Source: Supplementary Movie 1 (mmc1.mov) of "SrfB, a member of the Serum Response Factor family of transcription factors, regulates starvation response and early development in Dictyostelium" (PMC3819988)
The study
The authors disrupt srfB, which codes for a relative of Serum Response Factor, and compare the mutant with its wild-type parent, AX4, during growth, starvation and multicellular development.

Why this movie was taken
It belongs to the chemotaxis assay. Cells were starved in shaken suspension, plated on glass-based dishes and stimulated locally with a microcapillary filled with 1 mM cAMP, seen entering from the left. Labels "srfKOt5" (first frame) and "srft7" (last frame) indicate srfB-null cells, probably after about 5 and 7 h of starvation. The view is transmitted light (DIC), with no fluorescent marker. The two frames differ in magnification (20x and 100x objectives were used), so the file seems to join separate clips. Images were captured every 0.66 to 1.8 s; the printed time of day runs from 17:12:08 to 17:49:48, probably with gaps. No scale bar is visible. Whether wild-type or cAMP-pulsed cells appear in between is unknown.

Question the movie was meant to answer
How do starved cells lacking srfB move, shape themselves and orient relative to a local cAMP source?

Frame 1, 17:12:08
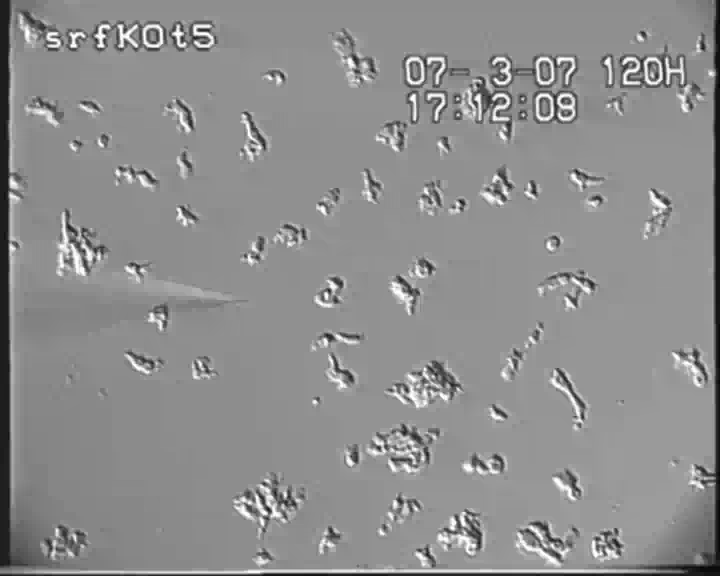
These Dictyostelium amoebae have been starved, which normally switches them from feeding alone to gathering into a multicellular body. In wild-type cells, known from other work, starvation induces the cAMP receptor cAR1, adenylyl cyclase and cell adhesion proteins. Receptor signalling through G proteins and Ras then builds actin at the end facing the higher cAMP, while myosin II contracts the sides and rear. Cells elongate, crawl up the gradient, relay cAMP and join head to tail in streams. The capillary stands in for an aggregation centre, testing whether cells without srfB can polarise and orient toward a local source.

At about 5 h of starvation, the srfB-null population is mixed. Some cells are small and rounded, others irregular or drawn out, and a few line up in short chains, so at least some can take an elongated form. Many sit in compact clumps, showing that they cohere, though the clumps probably formed during shaking rather than by chemotaxis. Neither the single cells nor the groups share an orientation toward the capillary tip, and no cells have gathered there. That fits a response that has not yet begun or is weak; a single frame cannot separate these, or show whether any cell is moving.

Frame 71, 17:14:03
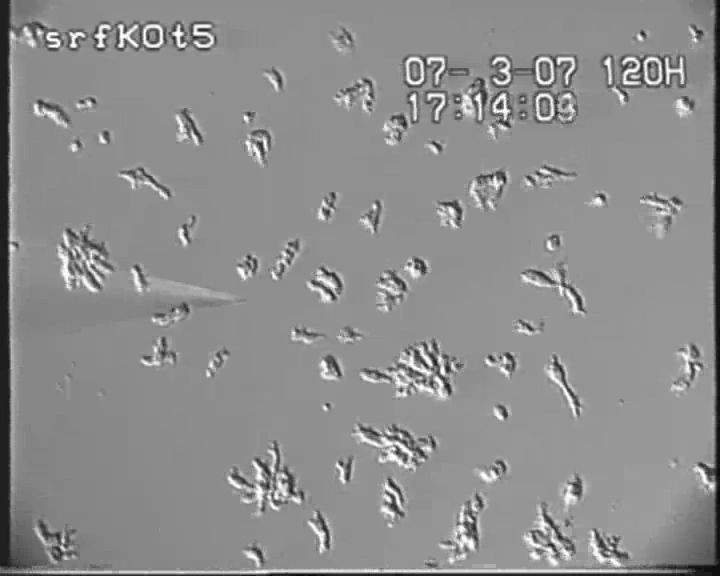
The srfB-null cells are motile and many are polarising, so losing srfB has not abolished locomotion at this stage. In about two minutes the compact clumps loosen as their members elongate. The large clump below and beyond the capillary tip sends a slender cell out on its tip-facing side, the one beneath it does the same, and the lower clump pushes fingers upward toward the source. Several small groups around the tip also shift slightly nearer, generally by a cell length or less. That suggests weak chemotaxis, probably through actin-driven protrusion at the up-gradient side with myosin II retracting the rear.

The response is uneven: a rounded cell stays put, the clump beside the capillary shaft splays in several directions, and no cells have collected at the tip. Cell-cell adhesion probably still restrains clumped cells, and some splaying could simply be spreading after plating. Without a wild-type comparison, this slowness cannot yet be attributed to srfB.

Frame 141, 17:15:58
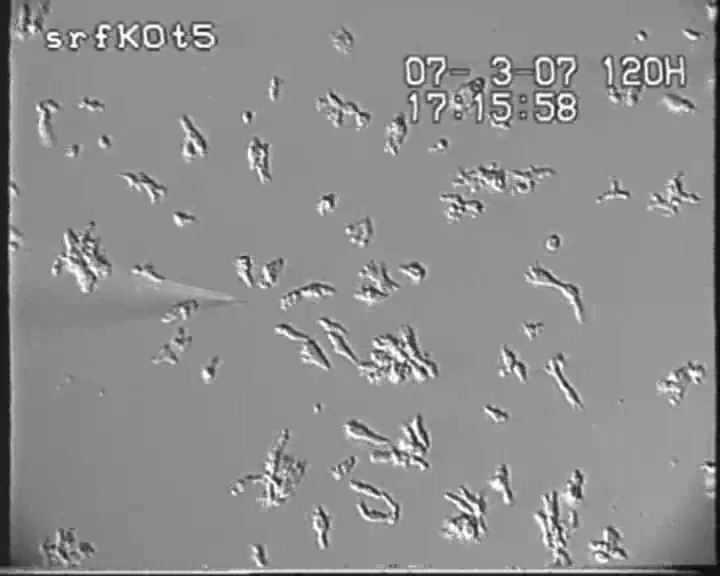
The srfB-null cells nearest the source now show clearer chemotaxis and are starting to pair head to tail. The slender cell that the large clump had extended toward the tip pulls free by about 17:15:00 and crawls up behind a smaller cell, although its thin rear touches the clump again by the end. Beside it, a formerly compact cell elongates and falls in behind another leader, so two short files point toward the capillary. Just beyond the tip, a compact group draws out into a file along the same axis. Steady, directed travel, about a cell length or less in two minutes, makes simple spreading a poorer explanation here.

The followers may be sensing cAMP relayed by their leaders, or simply following the same capillary gradient; polar adhesion could then hold the pairs together. The cell's brief escape and renewed contact suggest that clump adhesion slows responders without wholly trapping them. Farther away, elongated cells barely advance and groups splay or merge without common orientation, while the clump beside the shaft stays put, so polarity alone does not ensure directed migration.

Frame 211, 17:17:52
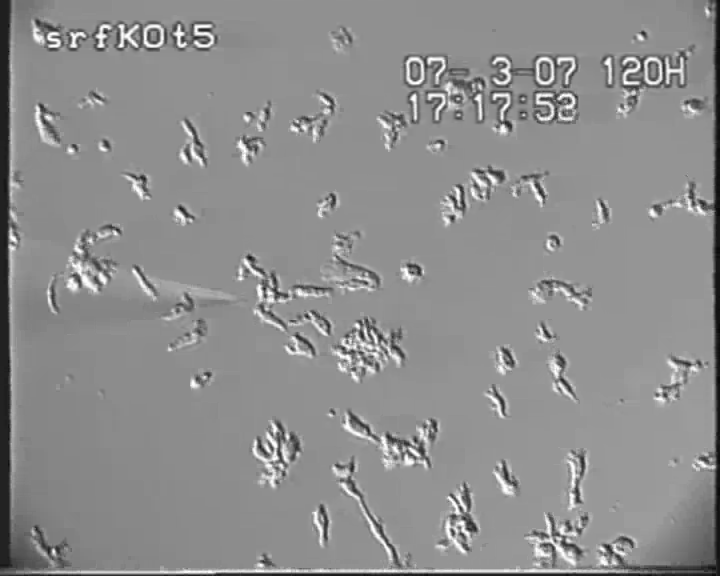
The srfB-null cells nearest the source have now gathered at it. Two cells beside the tip, the file beyond it and the leader of a pair below converge into a small branched cluster, so the mutant can read a local cAMP gradient and reach its source. The contacts between cells are changeable: the pair's leader moves on while its follower drops back and shortens, and the neighbouring pair arches over until its front touches the leader's rear instead. Head-to-tail contacts here are thus exchanged rather than fixed. Shared attraction to the capillary explains this convergence without relay, though relay remains possible.

The large clump also creeps nearer as a mass, roughly a cell length, its members splayed radially, probably because adhesion holds together cells pulling in different directions. Below it, a folded chain straightens into a long file with a small cell at its front; its front hardly advances while its rear swings outward, so this is rearrangement more than chemotaxis. The shaft-side clump, static until now, releases one elongated cell on the side away from the tip and stretches an arm outward, neither clearly toward the source. Most distant cells still lack a common direction, consistent with a shallow gradient or uneven competence.

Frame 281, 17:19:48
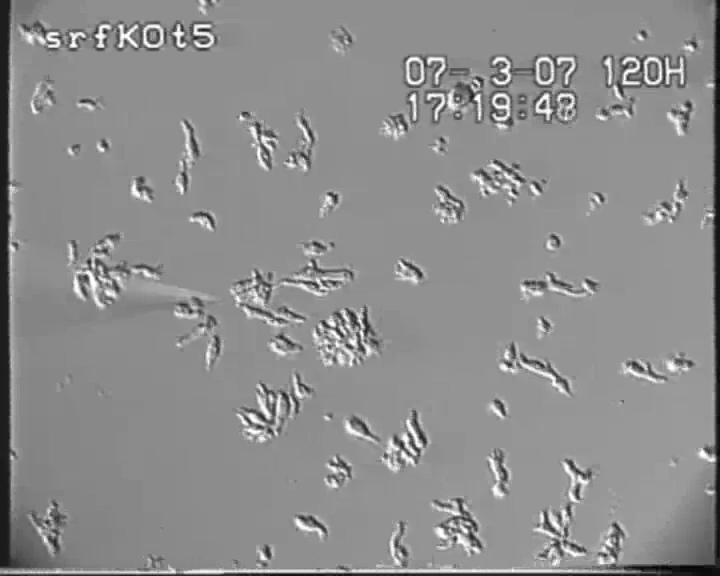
The srfB-null cells hold their position at the source and track it. The capillary tip draws back by about half a cell length near 17:18:20, and over the next minute and a half the branched cluster shifts after it by less than a cell length while packing into a compact knot. Just behind, a looped group narrows into a parallel bundle aligned with the source, so these cells probably keep reading the gradient as it changes.

Adhesion shapes the groups. The large clump creeps closer and draws in its trailing cells, becoming rounder. The lower clump fans out, its members nearly parallel, and advances about a cell length upward to meet a cell that had just settled from the medium. By contrast, the long file thins to a strand and snaps near 17:19:00, and its halves shorten, suggesting that tension outgrew its weakest contact. Farther off, a pair stretches toward the source and joins a neighbour. At the shaft-side clump, the shed cell comes back to its edge and an elongated cell lying on the shaft also makes contact, so the earlier shedding was not lasting dispersal.

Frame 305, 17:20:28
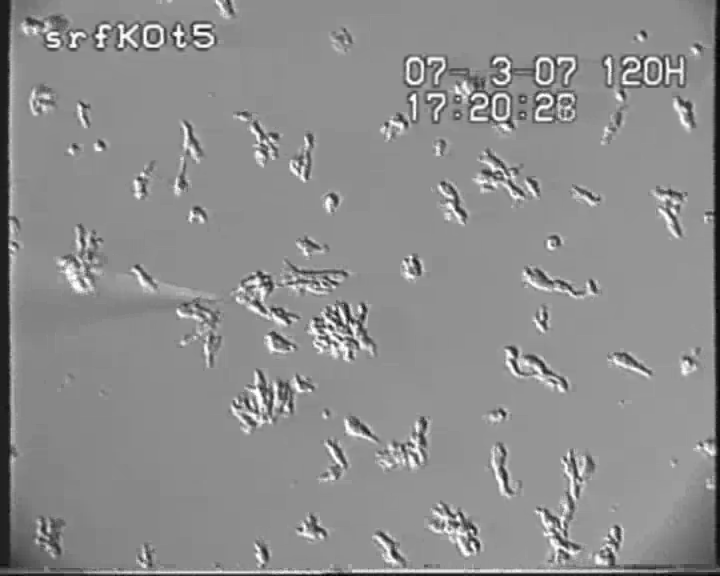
Over these 40 seconds the srfB-null cells at the source consolidate rather than recruit many newcomers. The knot holds its place against the tip, and the short file below draws its front closely into it. The parallel bundle behind stays aligned and reaches toward the knot by a thin process. The cells just under the capillary extend along it toward the tip. Sustained signalling there probably keeps actin protrusion turned to the source while adhesion binds arrivals together.

The large and lower clumps creep nearer by only a fraction of a cell length. By contrast, the shaft-side clump contracts away from the tip and leaves one elongated cell behind, so that contact has broken again; the clump's retreat did more to separate them than the cell's own advance.

Farther off, one pair stretches until only a thin strand joins its cells, other groups draw out or merge without a common direction, and some single cells round up. Polarity there remains labile, probably because the cue is weak.

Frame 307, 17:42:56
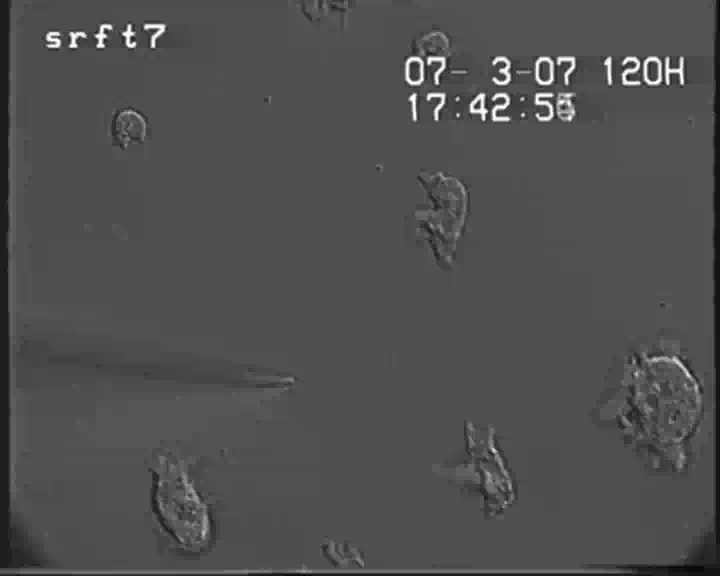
This is a new field at higher magnification, and the label now reads "t7", so the earlier knot is no longer in view and its fate is unknown. The clock has advanced only about 22 minutes, so if the labels give hours of starvation, these are a separately started culture rather than the same cells grown older. They are probably srfB-null cells after about 7 h.

The larger view shows where cells extend. Beyond the tip, three bodies carry ragged or lateral protrusions mainly on the source-facing side. The upper cell has a smooth, curved opposite edge, and so does the broad body, as expected if actin assembly is biased up-gradient and cortical myosin II suppresses protrusion elsewhere. The lower one is elongated roughly across the gradient, with an out-of-focus body on its source-facing side that could be a lobe of the same cell or a second cell lying above it. Below the shaft, an elongated body points its paler, granule-poor end toward the shaft rather than straight at the tip, and a distant cell stays nearly round. The broad body may be one unusually large cell, perhaps multinucleate, or several together. Movement is needed to confirm chemotaxis.

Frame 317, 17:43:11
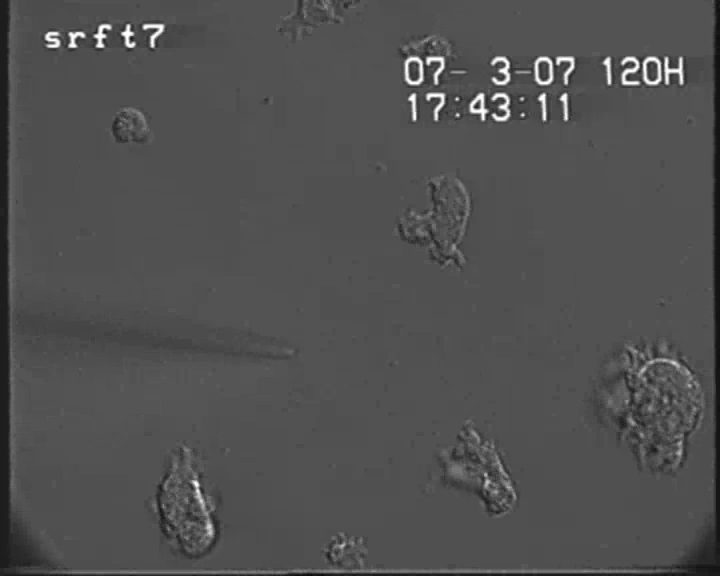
The srfB-null cells remodel their fronts within 15 seconds but barely travel, so this shows protrusion bias more than chemotaxis. The capillary tip is moved by less than a cell length early in the interval, so the cells may also be adjusting to a shifted gradient.

The upper cell gives the clearest response. Its ragged source-facing protrusions resolve into one rounded lobe, while its upper corner smooths and its pointed lower end shortens. Probably one actin-rich front is outcompeting the others, with myosin II drawing in the rest. The lower body keeps both its blurred source-facing part and a ragged upper end, so whether this is one cell with two fronts or two overlapping cells stays open. The broad body keeps its smooth far edge but bristles along its top as well as toward the source.

Below the shaft, the elongated body's pale end narrows to a thin process that still faces the shaft, and a small bulge appears on its tip-facing flank, perhaps a new front. The distant cell stays round. A slight refocus makes the finer surface changes less certain.

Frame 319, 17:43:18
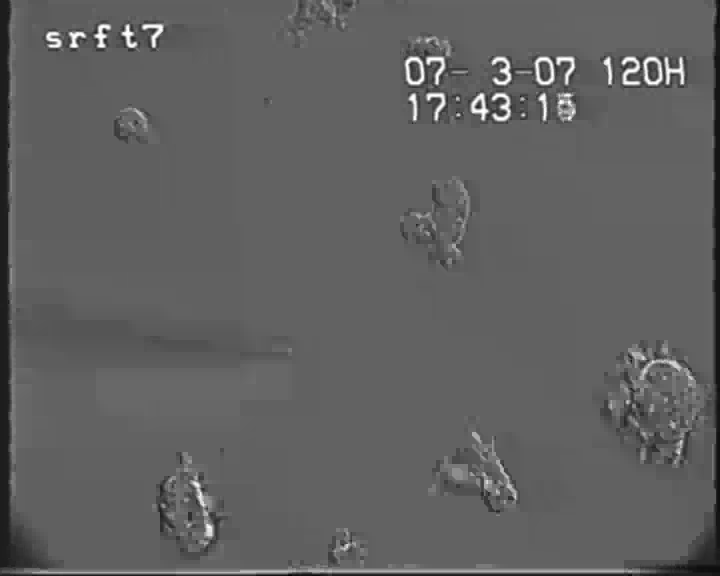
The srfB-null cells hold the same protrusion pattern over these few seconds, and none clearly travels. That says little about their chemotaxis: wild-type AX2 amoebae starved for 5 h crawl toward a cAMP capillary at about 10 µm per minute [PMC1325028], so even an efficient cell would advance only about a micrometre here.

What persists is the bias. The upper cell keeps its single rounded lobe toward the source opposite a smooth, curved edge, so this front has lasted at least these few seconds. The lower body still shows both its source-facing part and its upper end, with nothing yet to tell one forked cell from two overlapping ones. Below the shaft, the elongated body's narrow pale end looks shorter, perhaps the start of its withdrawal by myosin II, but coarse compression in this frame makes that change, and the spikier surfaces of the lower and broad bodies, unreliable. The distant cell remains roughly round, with no clear front.

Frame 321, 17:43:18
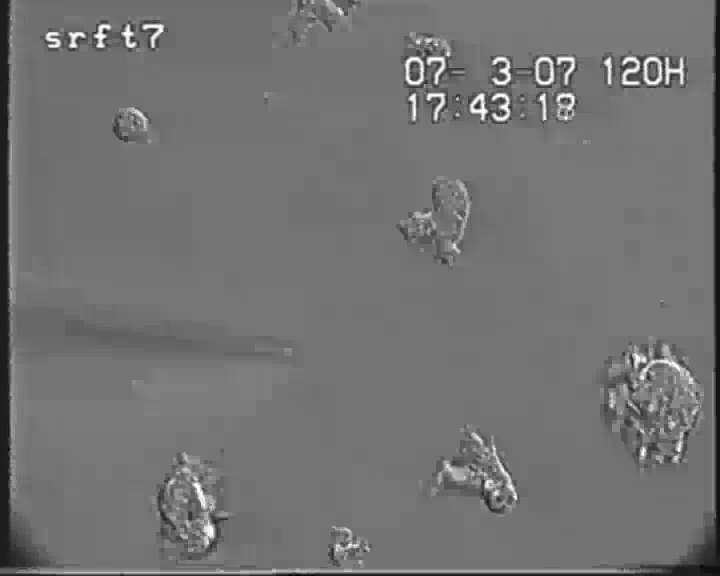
The srfB-null cells do not visibly travel or repolarise over these two or three seconds, too short to judge their speed. The upper cell keeps its lobe toward the source and its smooth far edge. The lobe's margin looks slightly more pointed, but that is within the compression noise, so a new protrusion cannot be claimed.

Persistence helps with features doubted before. The lower body's forked upper end and its source-facing part both remain as the picture sharpens, so both are probably real, and the side part now ends in a crisper edge; whether it belongs to the same cell is still uncertain. The broad body again bristles toward the source and along its top, but it also carries projections on its lower edge, so its bias is weaker than it first appeared, and actin-driven protrusion is probably not confined to one front. Below the shaft, the elongated body keeps its short, narrow end and a fine flank process, so further withdrawal is not evident.

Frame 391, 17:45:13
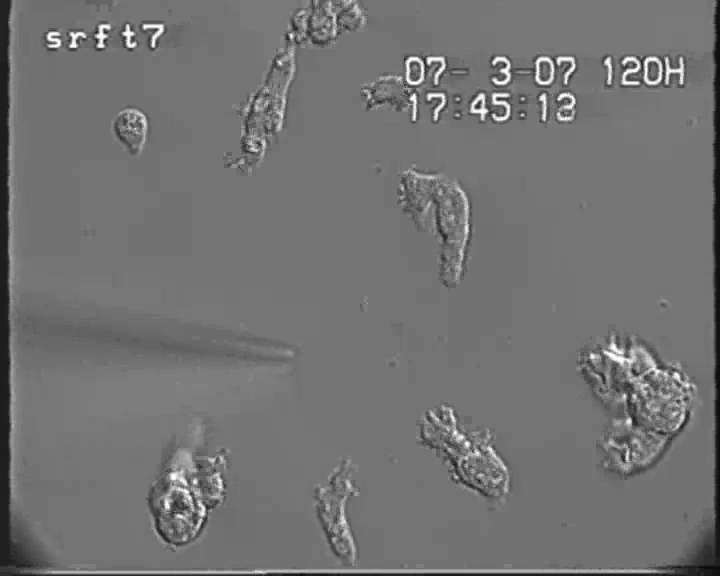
The srfB-null cells now travel as well as remodel, supporting chemotaxis in some of them at t7. Over two minutes a cell beneath the tip crawls into view, its ragged front leading toward the source and its body narrowing behind. Another stretches out of the clump above toward the capillary, its thin rear still attached, probably by adhesion. None has reached the tip.

Several apparent single bodies prove to be adhering cells. The lower body's source-facing part comes into focus with an outline of its own and, by about 17:44:30, lies as a smooth oval along the elongated cell, so these are most likely two cells; they then slide together and one broad, pale front spreads toward the source. The broad body shows separately outlined parts above and below a round centre and hardly advances. Below the shaft, rounded bodies become distinct; a lobe pushes out level with the ground beneath the tip and is drawn back, and a pale, out-of-focus process then rises toward the capillary, probably off the glass.

The upper cell repolarises. Its source-facing lobe lasts nearly a minute, then yields to a front at its upper end, while a narrow, granule-poor process grows from its lower end and the whole cell lengthens by roughly 40%. Gradient sensing thus seems to work, but front selection varies between cells.

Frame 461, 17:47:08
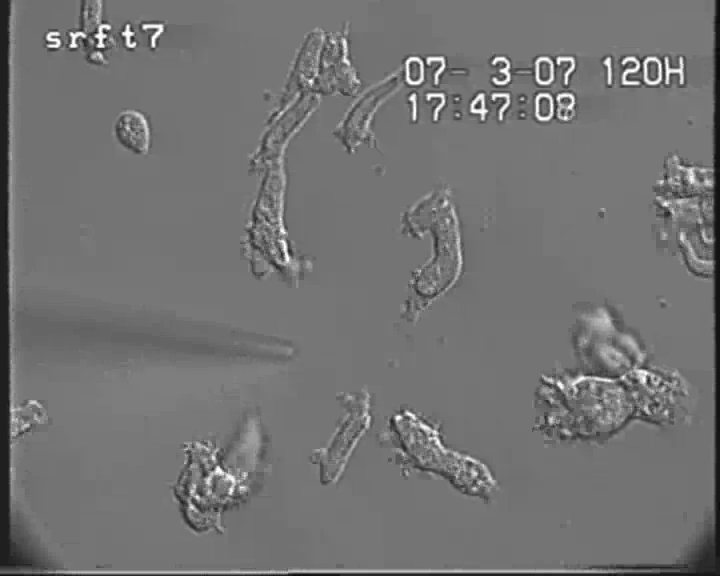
The srfB-null cells converge on the source from several sides, and some begin to line up head to tail. The clump above sends out elongated cells behind the one already leaving, and they form a file. Its leader splits its front in two, keeps the lobe pointing toward the shaft, then withdraws it and turns to the tip. Beneath the tip, another cell forks for about a minute before its right arm wins; its rear follows and it advances most of a cell length. Choosing between rival protrusions thus looks like their steering, probably by local competition for Ras-driven actin assembly.

The upper cell's narrow lower process becomes a second front bending toward the source while the first persists, so its polarity is unresolved. The lower pair, by contrast, stretches into one waisted body with a single ruffling front on the source side.

The broad body edges closer, draws in its lower lobe and raises a blurred process that bends and shortens. Its waist favours several adhering cells. The shaft-side group keeps an out-of-focus process raised toward the capillary. Newcomers enter from the edges, but the round cell stays, and none has reached the tip.

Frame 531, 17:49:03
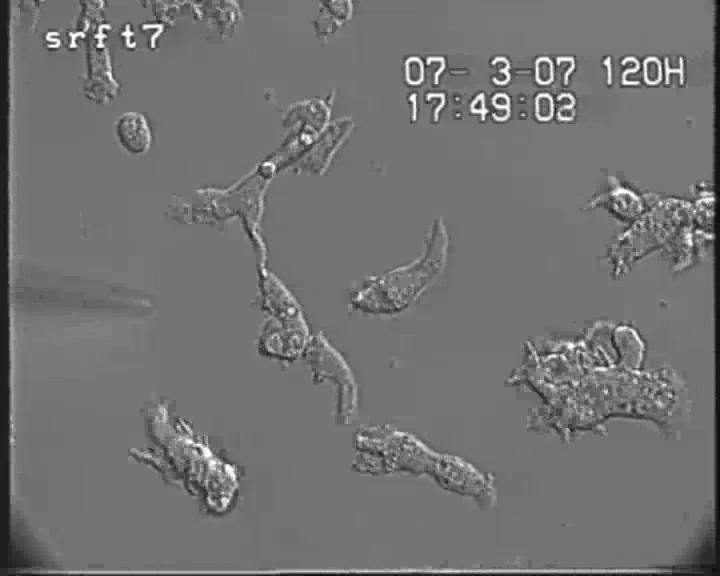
The srfB-null cells now face a stricter test: the source moves. The file's leader first reaches the capillary just behind its tip, though perhaps at a different height, and pushes on past it. The capillary is then drawn back by about a cell length within some five seconds, near 17:48:22. The leader does not follow at once: its front, already beyond the tip, forks and touches the cell from beneath, then shortens while that neighbour turns its front against it. The leader's own follower enlarges a side front, begun before the move, toward the capillary side, so the two pull apart until only a thin strand, probably adhesion under tension, joins them.

The upper cell resolves its polarity before the source moves: its upper lobe narrows into a tail and one broad front swings toward the tip. That swing continues afterwards at a similar pace toward the new position, which fits continued gradient reading but does not by itself prove a response to the move. The shaft-side group loses its raised process before the move, then extends arms toward the new tip, a clearer re-orientation. The broad body's blurred process settles into focus as a curled cell, supporting a multicellular group. The round cell remains unresponsive.

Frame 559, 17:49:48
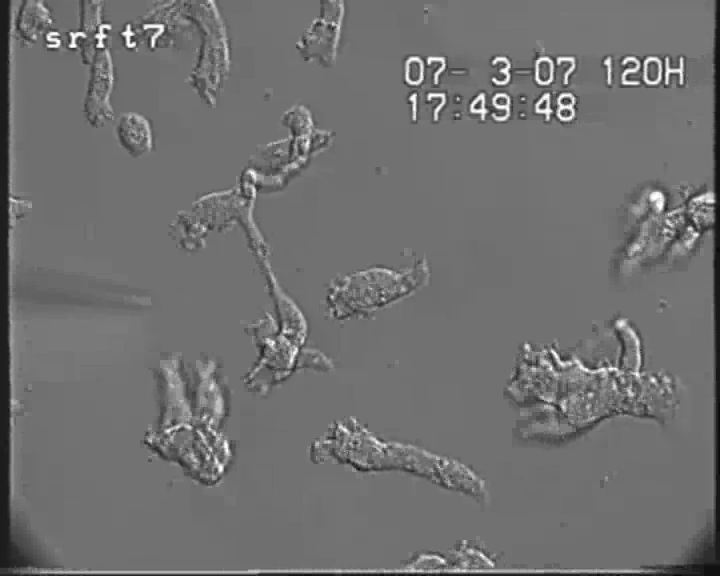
With the capillary now still, the srfB-null cells keep closing on its new position. The upper cell's axis swings to within about ten degrees of the direction of the tip as its single front advances and its tail shortens, as expected if actin protrusion and myosin II rear contraction are coordinated. The waisted body below, probably two cells joined end to end, loses its constriction and stretches mainly from a ruffling front while its rear lags. The cell joined to the leader draws in its tail and pushes ragged protrusions beneath it, generally toward the source side.

The leader and its former follower stay tethered. The strand lengthens without visibly breaking as the follower's front bends toward the tip, so the contact probably bears tension and hinders both. In the shaft-side group, a second raised, out-of-focus arm joins the first within about 20 seconds; both persist, probably extending toward cAMP above the glass.

More elongated cells arrive from above, but the right-hand group draws back and the round cell stays inert. Cells without srfB can therefore polarise, steer and adhere, though unevenly; without wild-type cells here, their efficiency cannot be judged.

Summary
Starved Dictyostelium cells sense extracellular cAMP through receptors known from other work, build actin protrusions up-gradient and contract their rears with myosin II, so that they can crawl and aggregate. In the 5 h clip, the srfB-null cells begin rounded, irregular or clumped (17:12:08). They loosen and elongate by 17:14:03, form short files toward the capillary by 17:15:58 and gather at its tip by 17:17:52. The cluster follows a slight tip withdrawal by 17:19:48 and is still there at 17:20:28, while many distant cells remain without a common direction.

The second sample, probably starved for 7 h, shows how cells steer. Protrusions change while cells barely travel at 17:42:56–17:43:18. By 17:45:13 some advance and several apparent single bodies prove to be adhering cells; by 17:47:08 several converge after rival fronts are resolved. The capillary is drawn back near 17:48:22, and the cells keep closing on its new position at 17:49:48. Adhesion joins cells into files and groups but probably also holds some back.

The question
Cells lacking srfB can polarise, crawl and orient to local cAMP. They gather at the source by 17:17:52, and net drift toward the tip is found among cells within a few cell lengths of it but not farther away. At t7 the upper cell goes from shifting and competing fronts (17:43:11–17:47:08) to an elongated, single-front form that points at the tip (17:49:48). Its turn began before the source moved, so that is supporting rather than decisive evidence of continued gradient reading; the shaft-side group re-aims its arms after the move. Responses are uneven: distant cells lack common direction, several cells fork, and one nearly round cell never travels, although it briefly forms a point (17:45:13).

The study's companion clip of AX4 at t5 offers a rough control. Over a matched eight minutes, the area covered by cells close to the tip rises about fourfold in both strains, so no failure of gathering is evident in the mutant. The AX4 cells look like longer, smoother rods, and after the first eight minutes they go on to build branching streams; the mutant t5 clip ends too early to test that. With one clip each, filmed a week apart at different cell densities, a modest delay or defect cannot be excluded. Other work links SrfB to starting development and to cell migration [PMC3640940]. No t7 control is available, and differing samples and magnifications prevent a fair t5–t7 comparison.

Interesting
First, several cells steer by splitting their front and keeping one branch, and the upper t7 cell carries fronts at both ends before one becomes a tail. In other work, pseudopods are modelled as competing for a finite actin pool [PMC12088397], and cells starved for 5–7 h are described as having a fairly fixed polarity axis [PMC2729408], so a two-ended cell is notable. I am confident of the switching, not of the mechanism or any role for srfB. Imaging Ras, F-actin and myosin II reporters in mutant and wild type under identical gradients would test this.

Second, the strand between the file's leader and follower lengthens without visibly breaking (17:49:03–17:49:48). It could be adhesion that resists separation and slows both cells, or a membrane bridge. The tether is clear, its nature uncertain. Membrane dyes, adhesion-blocking antibodies and laser cutting could distinguish these.

Third, the shaft-side group raises blurred arms toward the capillary (17:45:13, 17:49:48), perhaps following cAMP above the glass. I am moderately sure they leave the focal plane, less sure why. Three-dimensional imaging with the capillary at different heights, or filled with buffer, would test this.

